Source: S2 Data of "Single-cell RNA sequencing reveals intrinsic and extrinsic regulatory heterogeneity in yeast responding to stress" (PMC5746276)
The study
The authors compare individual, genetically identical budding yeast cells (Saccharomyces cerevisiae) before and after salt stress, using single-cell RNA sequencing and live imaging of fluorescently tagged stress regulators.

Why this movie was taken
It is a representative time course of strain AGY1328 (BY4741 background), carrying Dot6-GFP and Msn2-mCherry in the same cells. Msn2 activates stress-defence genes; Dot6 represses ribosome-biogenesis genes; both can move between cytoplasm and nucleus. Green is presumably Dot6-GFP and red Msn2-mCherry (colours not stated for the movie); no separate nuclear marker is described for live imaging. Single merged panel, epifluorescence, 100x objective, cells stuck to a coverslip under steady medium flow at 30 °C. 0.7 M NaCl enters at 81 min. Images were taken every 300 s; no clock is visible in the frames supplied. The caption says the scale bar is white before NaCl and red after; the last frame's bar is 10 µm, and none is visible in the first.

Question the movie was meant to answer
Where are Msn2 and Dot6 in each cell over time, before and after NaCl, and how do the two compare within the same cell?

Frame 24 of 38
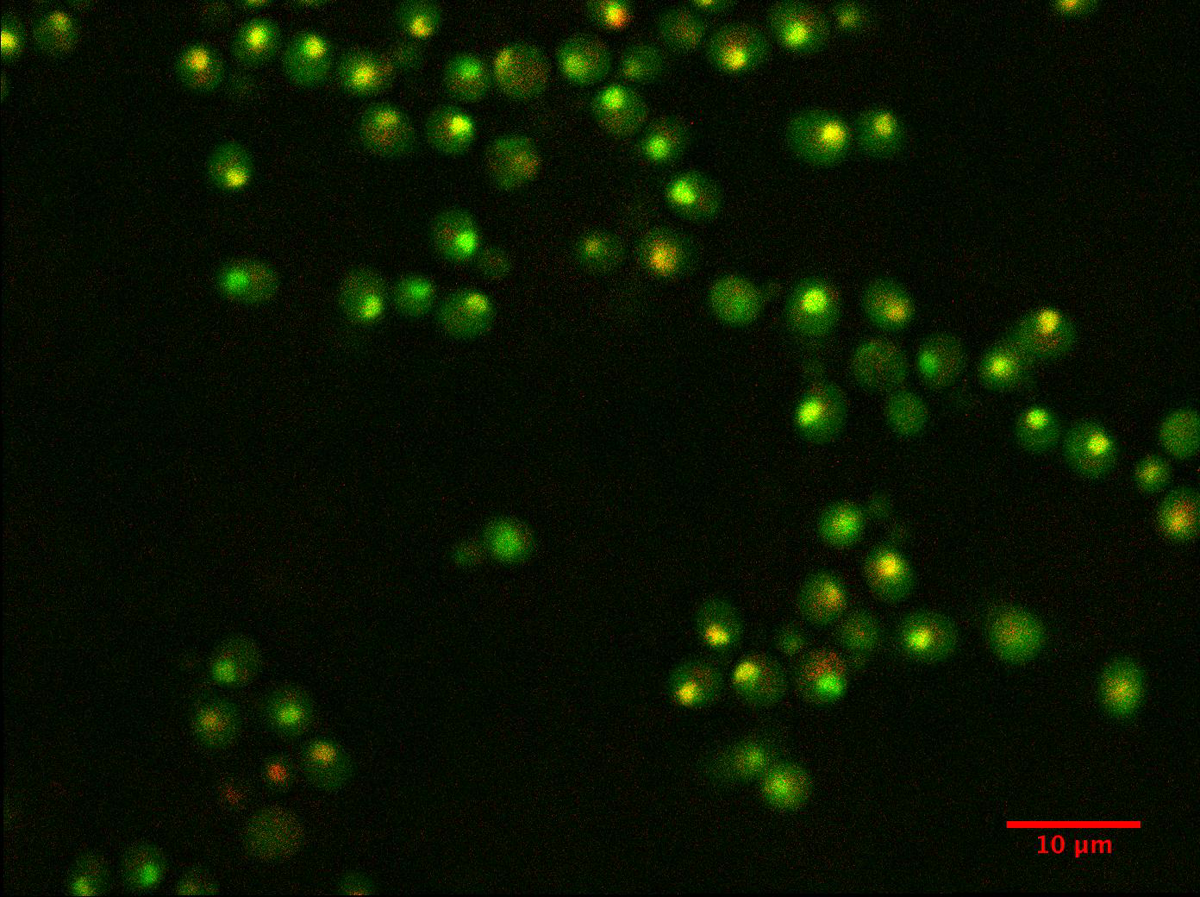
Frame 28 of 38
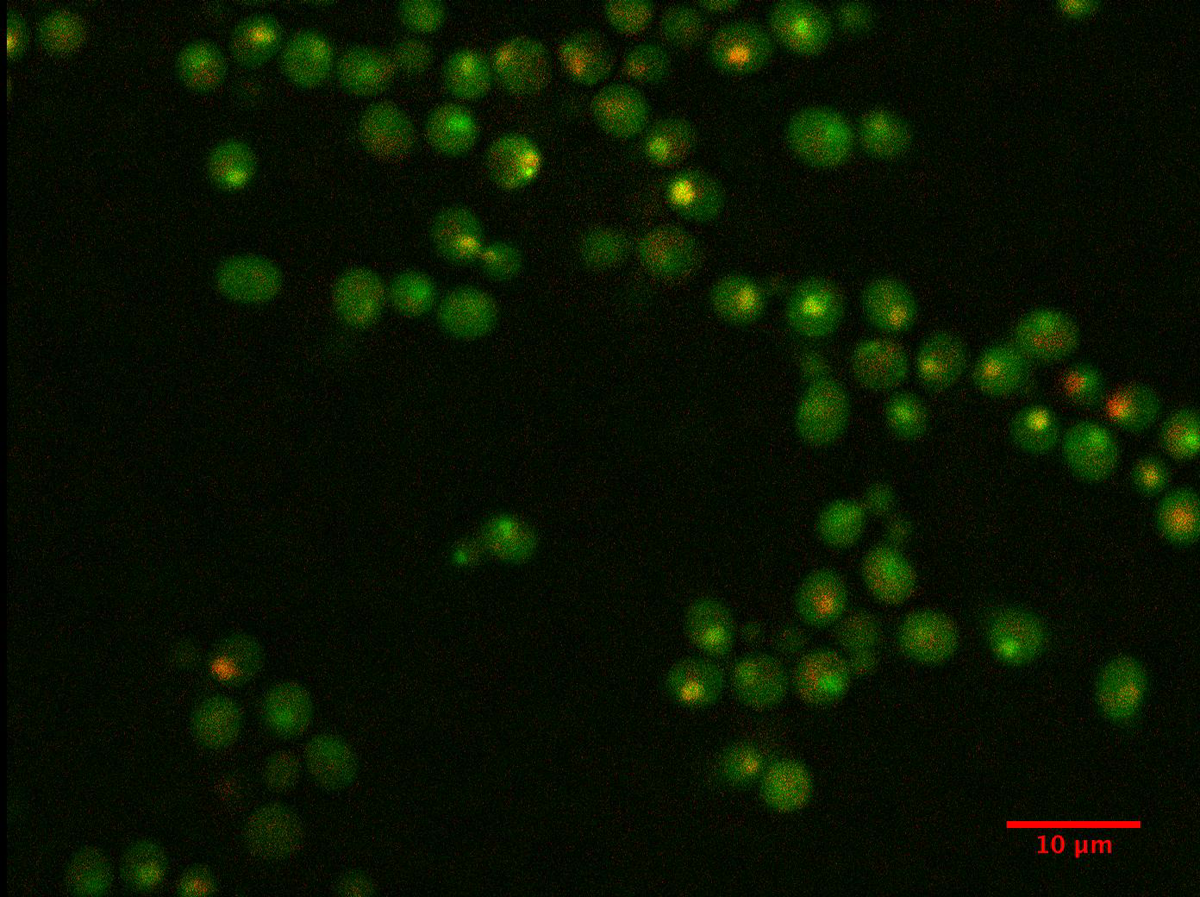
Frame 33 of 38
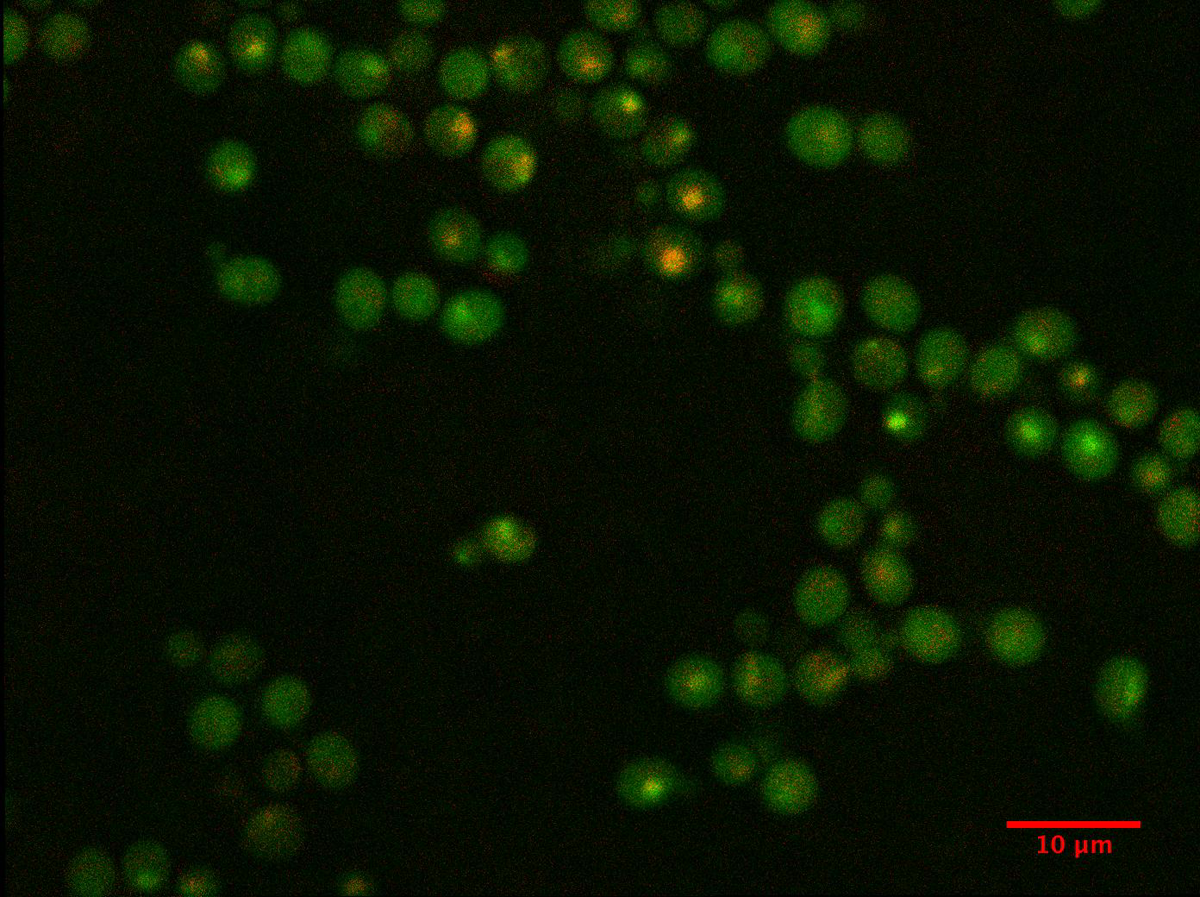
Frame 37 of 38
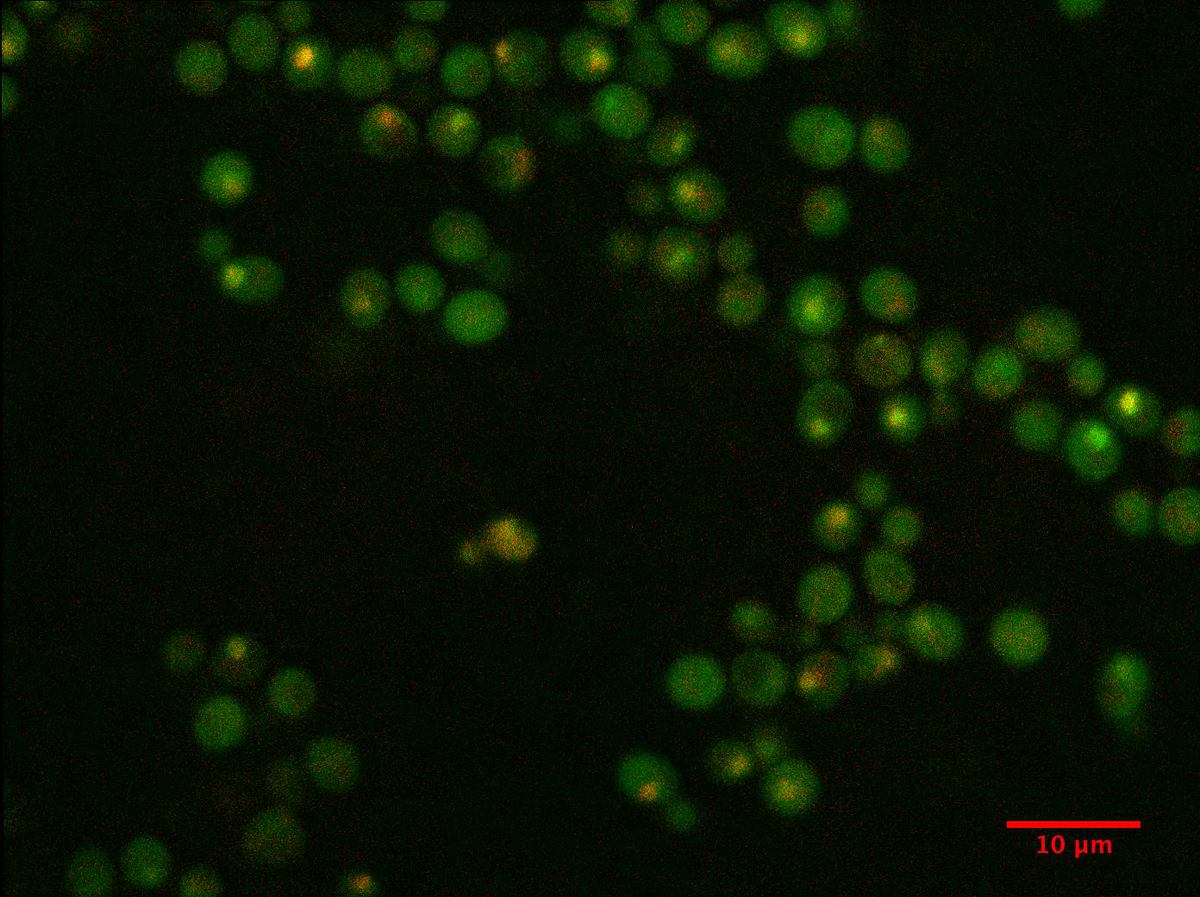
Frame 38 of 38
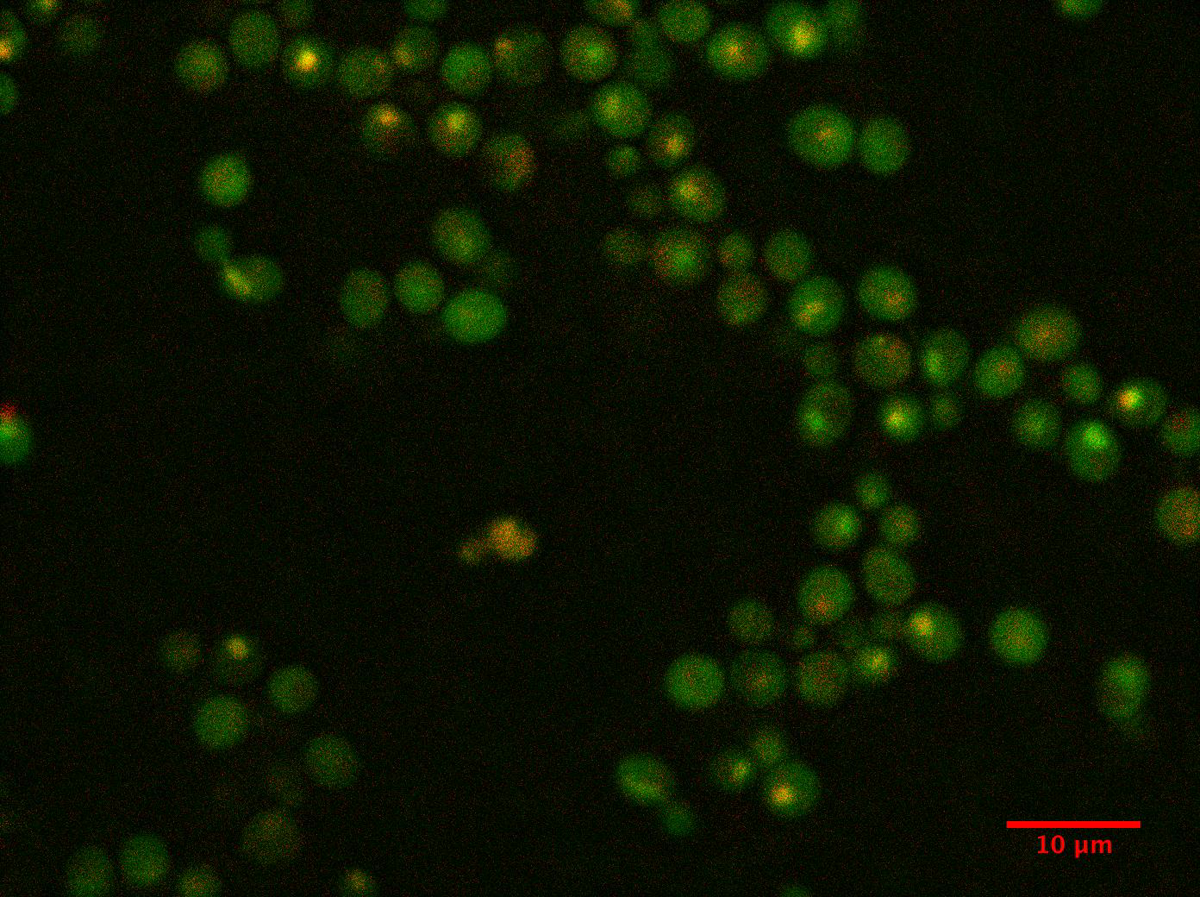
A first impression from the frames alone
Post-salt Msn2/Dot6 pulses may be timed to nuclear division. Seen: the lower-right mother is diffuse at 150 min. At 155 min it gains an Msn2-rich focus that reaches the bud neck. Over the next 10 to 15 min mother and bud each hold a focus, the mother's lies at the pole away from the bud at 170 min, and both are mostly dispersed by 180 min. The notes do not describe this sequence. The left oval mother likewise gains a focus from about 165 min that becomes a streak at the bud neck at 185 min, and the top-left mother's focus splits between mother and bud. Inference: these look like dividing nuclei, and in two of the cells the pulse seems to begin around division instead of being left over from the first response. Some pulses called random could therefore follow the cell cycle. Bias: a dividing nucleus is noticed only when it is labelled, so unlabelled divisions are missed.

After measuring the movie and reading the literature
Stress-factor pulse coincides with one nuclear division
In one salt-treated yeast cell the stress factor Msn2 enters the nucleus just as that nucleus appears to split into mother and bud, but only 1 of 24 inspected pulse onsets shows this clearly, and without a nuclear marker the movie cannot tell timing from coincidence.

The decisive test, pulse onset aligned to every nuclear division, cannot be run here: there is no nuclear marker, and unlabelled divisions are invisible. The timing claim is neither shown nor refuted.

Yeast divide the nucleus through the bud neck with its envelope intact, so a protein held in the nucleus draws that division. The first reader saw this in three mothers after salt. One of the three is a new pulse at an apparent split. The lower-right mother is diffuse in frames 28-31, gains Msn2 foci in the mother and on the bud side at frame 32, then mother and bud each keep one and the mother's moves to the far pole. It is not a jump in red background. Msn2 leads; Dot6 hardly rises then and peaks about 20 minutes later.

The top-left mother divided while still labelled from the first salt response. The left oval mother gains a focus at frame 34 with a small bud, and its nucleus elongates only in the last frame.

How often would this happen by chance? Twenty-five of 60 cells have an Msn2 onset late in the movie, and a random moment lies within 10 minutes of one 22% of the time. Of 24 onsets inspected by eye, one shows a split at onset, one a later streak, one follows a split, about ten show no visible division and about eleven are ambiguous. Several points go the other way. With a stricter threshold, which both new pulses pass, the 22% falls to 7%, with only eight onsets, most in cells with a bud or adjoining small cell. If all ambiguous cases were divisions, up to 14 of 24 could be related. Four labelled mother-bud-like pairs also appear before salt, so the pattern is not confined to salt. A test of whether neighbours peak together found no excess, but it was not validated. The Sfp1 movie could not test the idea.

The source paper plots these bursts in Fig 7 without cell-cycle alignment, and tests phase only on transcripts in Fig 5 and S2 Fig. The nearest paper opened, PMC9658999, reports Dot6 most nuclear through karyokinesis in unstressed cells. What would be new is an Msn2-led pulse at division in salt, resting on one cell.

Verdict: chance overlap is somewhat favoured (about 60%) over a real cell-cycle bias (about 33%). Cause and mechanism are untested, and nothing here extends beyond the cells counted.

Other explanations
Rival A (about 33%): a real cell-cycle bias of nuclear entry (TORC1/PKA is a possible cause, untested here). For: points (a)-(d) above and the 4 pre-salt pairs (frames 7, 7-10, 7, 10-11). Against: only 1 of 24 onsets is clearly at a split; about 10 of 24 show no visible division; in that one cell Msn2 leads and Dot6 barely moves, which is not the published Dot6 pattern; source and follow-up find little phase dependence.
The test of whether nearby cells peak together before salt found no excess (4 of 27 against 5.1 expected, p=0.80). It counts any neighbour, misses dim buds and was not shown to recover the visible pairs, so it settles nothing, but it gives rival A no support.
Rival B (under 5%): display, focus or noise artefact. Against: multi-frame foci and a stable background at frame 32. Out-of-focus bud nuclei may still be missed.
Rival C (applies to cell 27): the last-frame streak is nuclear migration or oscillation before anaphase. Plausible with a small bud. Unlikely for 47 and 25, where mother and bud foci follow.
Rival D (applies to cell 25): leftover first response. Supported there; rejected for 47 and 27, which were diffuse for 4 and at least 7 frames in Msn2.

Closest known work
Nearest: PMC9658999 (opened; J Cell Sci 2022). With a histone marker and karyokinesis alignment, Dot6 and Tod6 N/C is low in G1 and high through karyokinesis. Same: Dot6 linked to nuclear division. Differs: no salt; amplitude about 10% for Tod6 and smaller for Dot6; Msn2 absent from the keyword passages returned. Left as possibly new: an Msn2-led, salt-adapted, division-timed pulse, on one cell.
PMC9678356 (opened; eLife 2022 follow-up with the same Msn2-mCherry/Dot6-GFP pair). Dot6 peaks co-occur between unstressed cells of two-cell colonies (p=9.3e-4), Msn2 peaks do not; S/G2 cells show slightly higher acute peaks of both factors. Differs: pulses not aligned to anaphase in the passages read.
PMC13084002 (opened): keyword hits only cite the above. PMC5974876 (opened): short record without content. PMC5376668 and PMC8149833 (not opened): abstracts on light-driven Msn2 oscillation and Msn2/Msn4 pulses.

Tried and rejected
Tracking of 60 cells and an onset caller recover the visible salt response (median Msn2 score 46 at frame 17, 138 at frame 20). Fixed discs lose a focus at the cell edge (cell 47, frame 35), and some tracks are lost. The spot detector also found scale bars, red patches and edges, so its raw counts are not used. The neighbour co-peak test showed no excess (p=0.80) but was not validated on known pairs. Watershed split some mother-bud pairs wrongly, so division geometry was scored by eye, unblinded. The base rate depends on threshold: 22% at 50, 17% at 60, 7% at 70. An earlier reckoning of chance coincidences from an assumed 10-20 divisions is withdrawn, because divisions were not counted.

